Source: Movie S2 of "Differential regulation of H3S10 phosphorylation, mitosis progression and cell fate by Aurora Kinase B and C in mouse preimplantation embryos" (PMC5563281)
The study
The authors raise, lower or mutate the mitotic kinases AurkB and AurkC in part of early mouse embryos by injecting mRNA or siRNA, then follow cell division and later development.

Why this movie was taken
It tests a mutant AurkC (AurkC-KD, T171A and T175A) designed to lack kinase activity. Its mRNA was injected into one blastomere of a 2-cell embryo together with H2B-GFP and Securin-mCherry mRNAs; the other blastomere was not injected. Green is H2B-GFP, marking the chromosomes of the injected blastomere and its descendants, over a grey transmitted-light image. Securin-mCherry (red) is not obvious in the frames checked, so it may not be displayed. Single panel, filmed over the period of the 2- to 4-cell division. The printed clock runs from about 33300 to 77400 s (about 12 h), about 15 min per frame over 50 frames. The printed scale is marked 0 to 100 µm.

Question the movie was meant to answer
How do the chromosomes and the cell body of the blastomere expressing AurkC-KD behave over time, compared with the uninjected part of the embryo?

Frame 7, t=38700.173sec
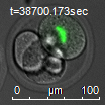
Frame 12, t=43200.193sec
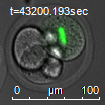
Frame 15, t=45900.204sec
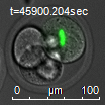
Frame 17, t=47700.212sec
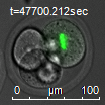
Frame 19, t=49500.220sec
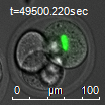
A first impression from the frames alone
The dominant defect before any cleavage failure is a metaphase-like hold of about nine and a half hours with good alignment. Seen: one H2B-GFP plate forms by frames 4-9. It stays single, inside a round cell with free-histone haze and no furrow, until about frame 43, while the sister has divided by frame 7. Established: loss of Aurora B/C activity is expected to impair attachment correction and weaken the checkpoint, giving misalignment, early exit or failed cytokinesis rather than hours of orderly metaphase. Inference: the mutant may leave enough AurkB activity for a checkpoint hold, may block APC/C or separase by another route, or may trap the passenger complex at centromeres so that anaphase cannot be licensed. A readout scoring only the final failure to divide would call this cytokinesis failure and miss the hold. Reporter dose (excess Securin-mCherry) and light damage are rival causes.

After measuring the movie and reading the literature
Mutant-kinase embryo cell stuck in mitosis ten hours
In one filmed mouse embryo, a cell given an inactive form of Aurora kinase C lined up its chromosomes but stayed in mitosis for about ten hours, roughly four times longer than a control cell; the chromosome plate then thickened and either broke up or turned face-on before an abrupt, blebbing end.

The evidence is one cell: no second AurkC-KD movie exists, and its securin channel is absent from the file, so cause and mechanism are untested here.

That cell is plainly held in mitosis. The nucleus breaks down between frames 1 and 2: it condenses and free H2B-GFP appears in the cytoplasm. By frames 4-5 the chromosomes form one bar, and the cell stays round and furrow-free until frame 43, about 10.5 h from breakdown to the abrupt change at frame 44. The uninjected sister divides at frames 6-7. A control cell with the same reporters separates its chromatin in about 165-180 min; the paper's control mean is 166 min, and the highest dot in Fig 1H, which omits AurkC-KD, is about 420 min. I infer that reporter load alone is an unlikely cause, though its dose here is unknown.

The first reader overstated the alignment. The plate is 7-8 um thick at frames 9-16, 8-10 um at frames 19-31, 11-12 um at frames 32-38, then 15-18 um and patchy at frames 40-43. A brightness step at frame 39 coincides with the faster opening but not its start. Either chromosomes scatter as cohesion gives way, known in human cells held in metaphase, or the disc turns face-on. A test of spot extent did not decide: diameter rises from about 20 to 24 um, near what I calculate for a turning disc, and only the increase from 2-3 to 4-6 clumps favours scattering. At frame 44 chromatin compacts and the cell blebs; two visible masses, unequal by frame 47, follow. Total visible signal falls, so exit, fragmentation and death remain open.

The claim that scoring division failure would miss the hold is only partly fair. The legend says 'cytokinesis failure', but the text reports strongly inhibited securin loss in 26 cells, links it to failed chromatid separation, and suggests sequestered passenger proteins or inhibited APC/C. Fig 2B stops at 180 min; Fig 2C shows an aligned plate. The hold's length and ending are what is missing.

Against a simple arrest model, the same double mutant in oocytes gives misaligned univalents, implying active APC/C, and retracted polar bodies. This blastomere looks more like 2-cell blastomeres arrested by the APC/C inhibitor proTAME. Which step is blocked cannot be read from H2B. Two comparison clips end still in mitosis. I judge it a real, largely foreseen metaphase hold whose late course is a new case of a known kind.

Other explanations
1. Excess Securin-mCherry. Against: control, AurkC-OE and siAurkB cells with the same reporters leave mitosis in about 2-3 h; control mean 166 min, n=40. For: dose in this cell is unknown. About 0.12.
2. Light damage or a sick embryo. Against: the sister divided on time, and the uninjected cells change shape again at frames 46-50, about 10 h later, as a next cleavage would (inference). For: only the injected cell carries fluorophores; brightness changes at frame 39; the whole embryo is lumpy at the end. About 0.1.
3. Chromatids separated along the line of sight. Against: an edge-on bar with an in-plane spindle axis stays single for 38 frames. About 0.03.
4. Late broadening is plate rotation. For: the long axis stays near 20 um while the short one grows, integrated signal is constant, and the rise in diameter to 24.1 um is near what a turning disc predicts. Against: stepwise thickening from frame 32, solidity loss, 4-6 peaks instead of 2-3. About 0.35.
5. Primary cytokinesis failure after normal anaphase. Against: no anaphase or furrow before frame 44. About 0.02 as first defect.
6. Frames 44-50 are death or fragmentation rather than mitotic exit: blebbing and falling signal allow it. About 0.4.

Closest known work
Nearest: PMC5563281 (source, opened): same cell and mutant; slow securin loss and failed chromatid separation, without hold length, plate opening or exit.
PMC3937256 (opened in passages): same double mutant in mouse oocytes; division failure, misaligned univalents, spindle localisation, retracted polar bodies; the L93A mutant arrests at metaphase I. Differs: meiosis, misaligned, not a simple arrest.
PMC3149067 (opened in passages): extended bioriented metaphase in human cells ends in scattering by uneven cohesion loss (44-360 min after NEBD), then death or exit. Same order of events if this plate scatters; different cells and cause.
PMC6770151 (opened in passages): APC/C inhibitor proTAME arrests mouse 2-cell blastomeres in mitosis (72% at 10 uM, 100% at 20 uM), abnormal divisions among those dividing at 5-10 uM. Same stage and hold; a drug.
PMC3123354 (opened in passages): checkpoint protein overexpression arrests mouse 1-cell embryos at metaphase.
PMC10965688 (search result only): inefficient checkpoint in early mouse embryos.
Yang et al. 2010 (kinase-dead AurkC in oocytes, cited by the source): not opened.
Left as new: the length and ending of the hold, in one cell.

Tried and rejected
Recovering Securin-mCherry: red minus blue is exactly 0 around the chromatin in all 50 frames, while the same measure falls from 144 to 8 in control S1A. Repeated or spliced frames: none. The frame 38-39 brightness step as sole cause of broadening: rejected, broadening starts at frame 32. Separating scattering from plate rotation by spot extent and peak count: inconclusive, since a turning disc predicts nearly the same enlargement. Counting chromosomes: not possible at about 1.14 um per pixel with clipping. Cytokinesis outcome at frames 46-50: boundaries overlap, left undecided.

